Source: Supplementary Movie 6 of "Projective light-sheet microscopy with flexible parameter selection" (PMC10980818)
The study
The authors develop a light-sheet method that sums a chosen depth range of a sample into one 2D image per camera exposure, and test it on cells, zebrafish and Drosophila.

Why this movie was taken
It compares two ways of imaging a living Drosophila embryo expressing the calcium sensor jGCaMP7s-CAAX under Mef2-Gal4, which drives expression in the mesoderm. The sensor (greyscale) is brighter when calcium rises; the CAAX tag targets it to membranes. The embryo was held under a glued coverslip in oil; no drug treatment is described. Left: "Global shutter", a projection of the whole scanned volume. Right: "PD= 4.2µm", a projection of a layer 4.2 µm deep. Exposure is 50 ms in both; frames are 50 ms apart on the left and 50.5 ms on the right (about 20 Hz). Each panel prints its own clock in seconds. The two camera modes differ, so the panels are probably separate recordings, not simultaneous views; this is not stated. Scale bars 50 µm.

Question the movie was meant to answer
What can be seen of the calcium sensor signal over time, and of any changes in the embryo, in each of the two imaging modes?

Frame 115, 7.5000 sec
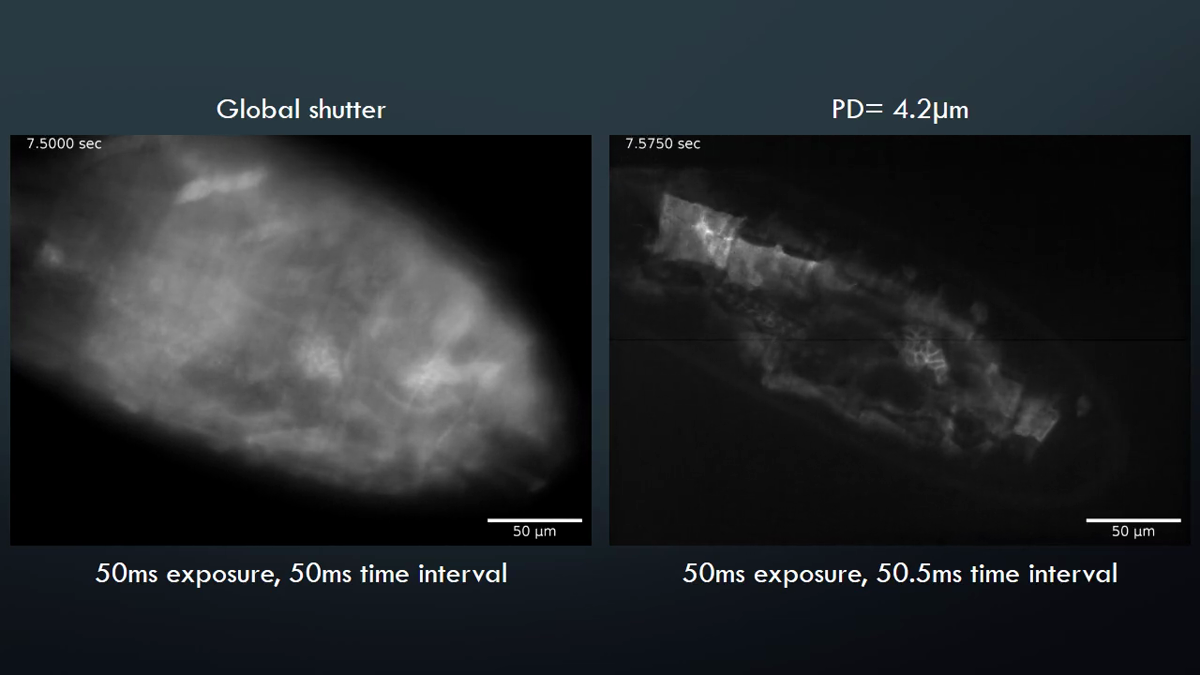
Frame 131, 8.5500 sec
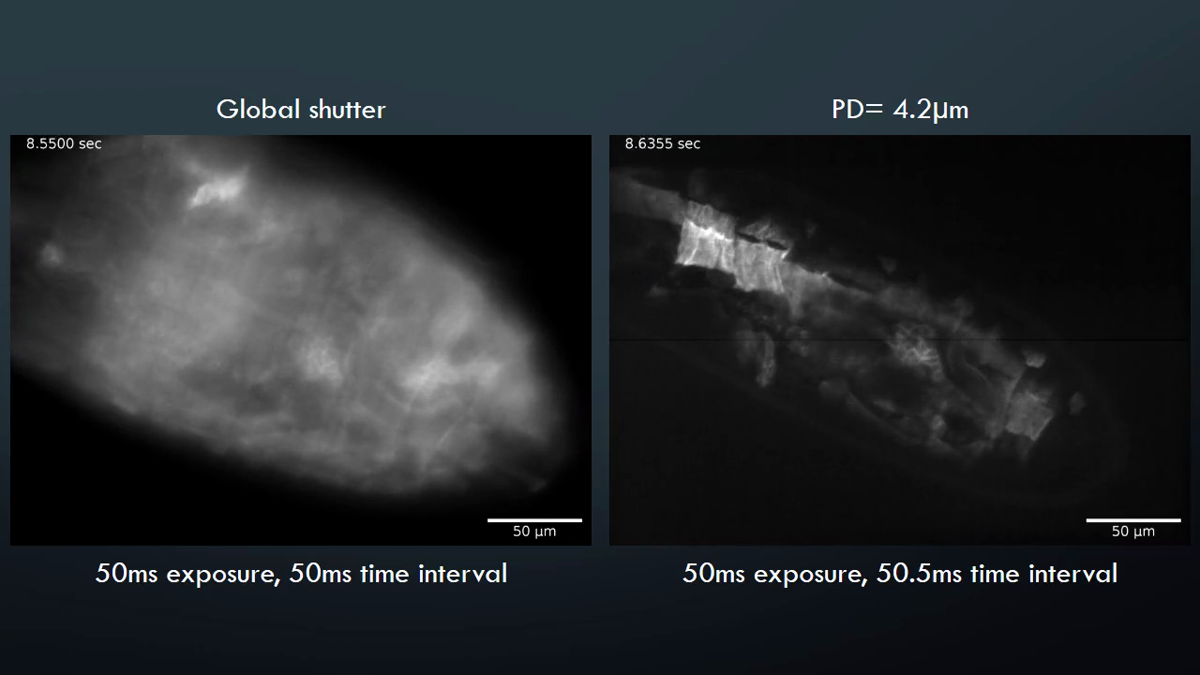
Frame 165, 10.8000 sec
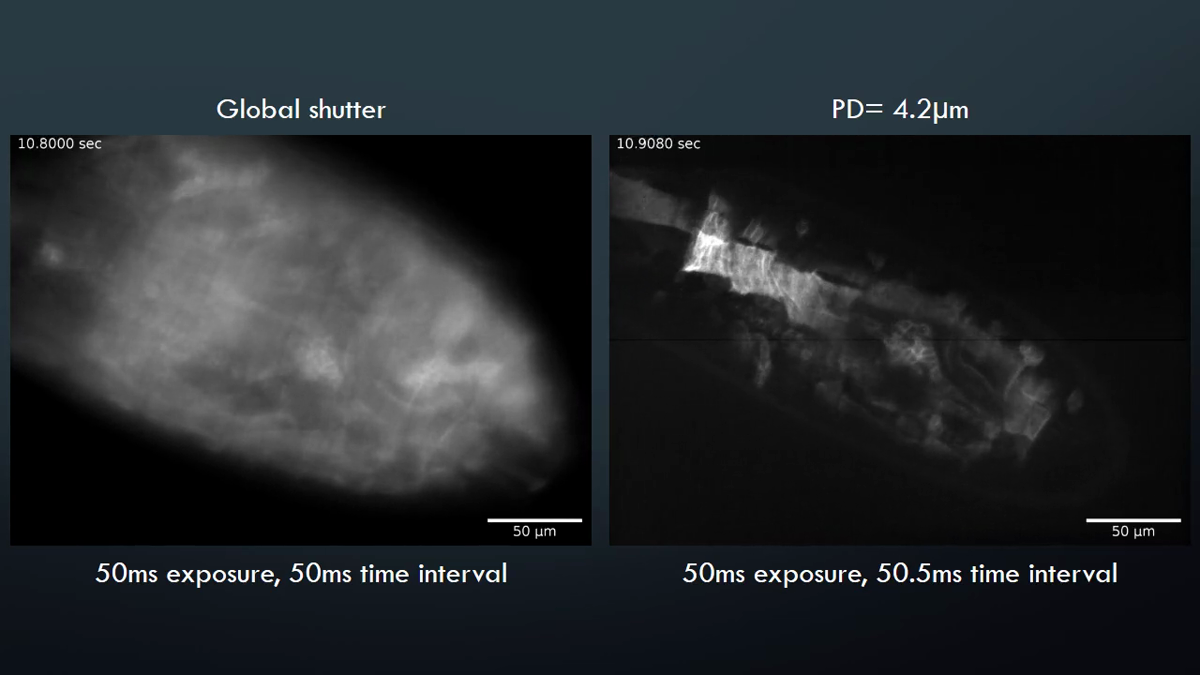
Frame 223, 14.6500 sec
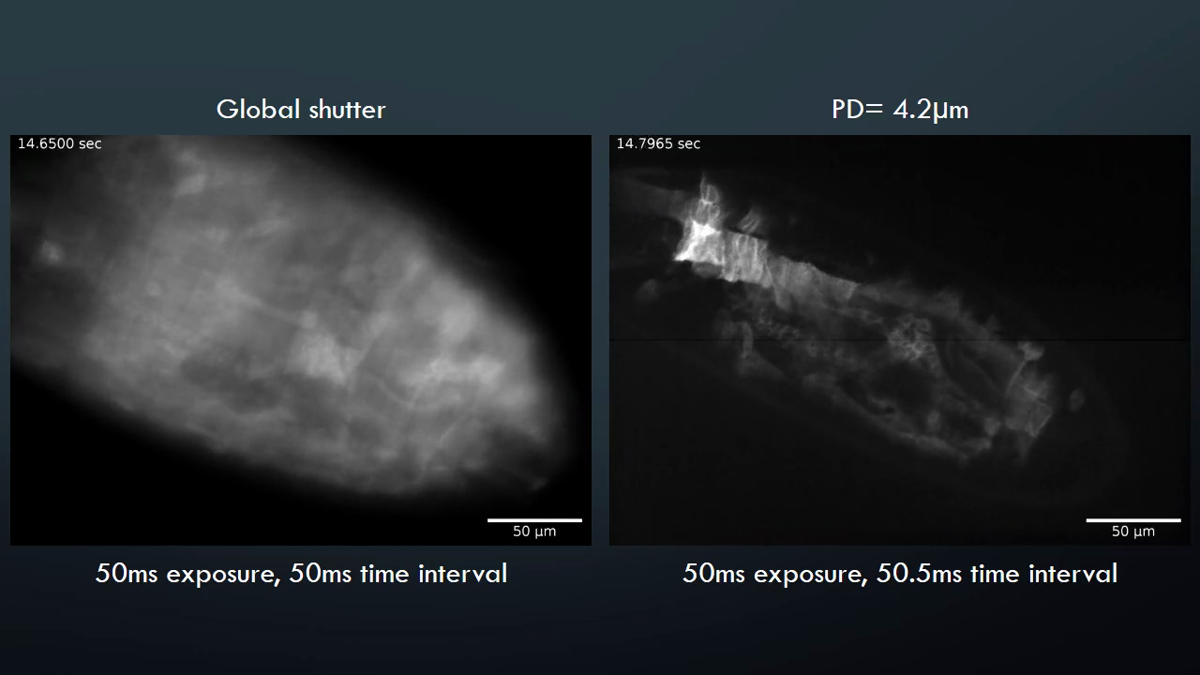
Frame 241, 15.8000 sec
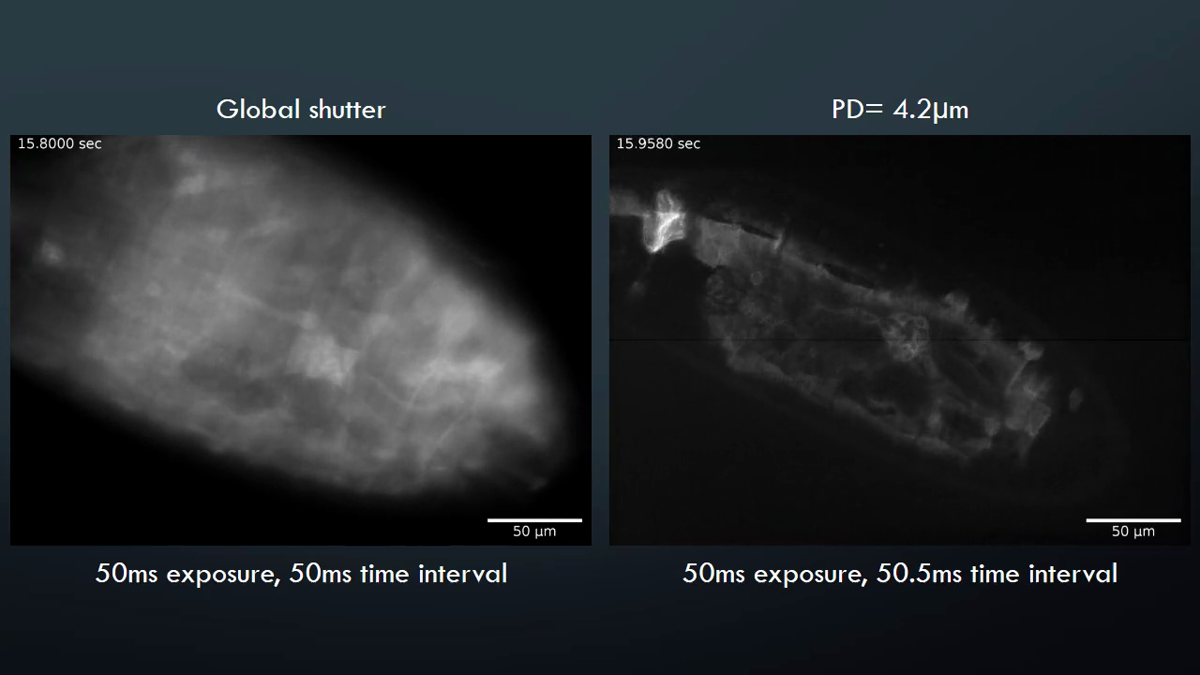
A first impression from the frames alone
Neighbouring muscle blocks recruit each other in both directions, possibly through mechanical stretch. Seen: one block lights up and shortens (about 4.5-6.3 s). The next block then lights up, brightest near their shared boundary (7.6 s), and the first block re-fires by about 8 s. A third block, on the opposite side of the first, joins at about 9 s, and the order later reverses. Established: embryonic muscle activity matures from sporadic twitches to nerve-driven bursts and partial waves. Inference: the brightness at the common attachment, and recruitment after a neighbour has pulled, raise the possibility that stretch or attachment tension triggers or assists calcium entry. Shared motor drive explains the sequence equally well, and membrane crowding at the junction could cause the bright border.

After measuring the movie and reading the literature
Neighbouring muscles fire in turn; stretch unproven
In one fly embryo, neighbouring body-wall muscles light up one after another, but in the clearest case the second muscle stays dark for about two seconds while being stretched and then lights first at a spot inside itself, which fits nerve input better than pulling without proving it.

What would settle the cause cannot be done here: there is no nerve silencing, synapse marker, cut attachment or inert membrane channel. The conclusion below is a ranking from one embryo.

The sequence itself is real. Block A lights at about 4.6 s and shortens; block B lights at 6.9-7.3 s; A re-fires from about 7.6 s. No frames are duplicated and little is clipped. Three details change: C, on A's other side, already brightens during A's first contraction; A's re-firing shows early at its end far from B; the reversal is only a different order of switching off.

A pulls B before B fires, which partly tests the stretch idea. B lengthens by about 27%, yet its whole-block rise comes 2.3 s after A's onset, while A is letting go. At 30.4 s B rises about 6 s after A contracted, with A steady. These two pairings speak against immediate stretch. Two others are compatible with it: C brightens after A starts pulling, and A's re-firing coincides with B's pull at this frame rate. During B's stretch there is also a small rise at its spot (61 to 74 at 5.58 s) and a partial recovery of brightness (38 to 43).

The start point is informative. At 6.91 s B's first signal is a compact spot about 28 µm from the junction (65 to 117 while the rest of B goes from 42 to 44); the bright border follows. The spot also flashes alone three times, at 0.3, 1.7 and 3.2 s, with A dark. It leads 2 of 3 readable B onsets; the third, at 44-46 s, has no clear leading spot, and neither of two A onsets starts focally. At 30.3 s a spot on C, beyond A, rises one kept frame before B's.

Shared motor-nerve drive explains most of this, and I put it at about 70%; that the spot is a synapse is about even. Stretch as a helper in some blocks remains possible at about 12%. Sensory feedback through neurons is not separable.

By eye, Movie 7 has one delayed neighbour and one block that contracts alone; Movie 5 shows no recruitment.

The source paper reports contractions with calcium rises and plots a kymograph of this recording in Fig. 3h, without separating these events. Local synaptic calcium signals in larval fly muscle are known from papers seen only as abstracts. What is left is one flashing spot, of untested identity, that leads some activations.

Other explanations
1. Immediate stretch triggering or assistance, at least in some blocks: about 12%. For: C at 5.4-6.1 s and A's re-fire at 7.58 s follow or coincide with a neighbour's pull (2 of 4 pairings); small spot rise at 5.58 s under stretch. Against: B's 2.3 s lag and the 30.4 s event (2 of 4); three spot flashes without a pull.
2. Delayed or release-triggered calcium entry: about 8%. For: B fires during recoil. Against: at 30.4 s A was steadily contracted.
3. Sensory feedback through neurons, then motor drive: not separable here; counted within nerve drive, about 15% of it.
4. Direct spread across the junction: about 5%. Against: B's first signal is 28 µm from the junction. For: the near-A half of B leads the far half.
5. Membrane crowding, focus or scattered light: about 5% as the main cause. Cannot explain B's onset, which precedes its shortening (left edge moves from about 7.5 s); could explain part of C's early brightening and the bright creases and edges.

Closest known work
Nearest paper opened: PMC10980818 (the source), same recording; it reports contractions with calcium rises and shows the kymograph; what is left is the order of recruitment, the missing immediate response of B to stretch, and the interior spot.
Not opened, seen only as search openings: PMC12641814, PMC12224541, PMC12034645, PMC8752601: local spontaneous or evoked synaptic signals imaged with GCaMP at the larval Drosophila nerve-muscle junction; same kind of local signal, but located synapses and not this embryo preparation. PMC4829418 and PMC3616270: neural circuits for segment-to-segment contraction waves in larvae; the latter states that sensory input is not required. PMC10713690: motor activity of the Drosophila embryo. Eight searches returned no paper on stretch-triggered recruitment between embryonic Drosophila muscles; this is a limited search and not proof of absence.

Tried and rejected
Interior strain by 1-D correlation gave poor matches beyond 50 µm, so edges and the tracked spot are used. The A-edge tracker is unreliable when both blocks are lit. An automatic search for compact jumps gave many moving-edge hits; it found the spot at 1.70 and 30.39 s but missed 0.26, 3.2 and 6.91 s, which come from the tracked trace. Other muscle regions: an upper lateral region rises at 8.2-8.5 s (29 to 48), but movement confounds it; the opposite flank region falls (41 to 32) and gives no support for common activation. Spot peaks after 8 s are near clipping and not interpreted.

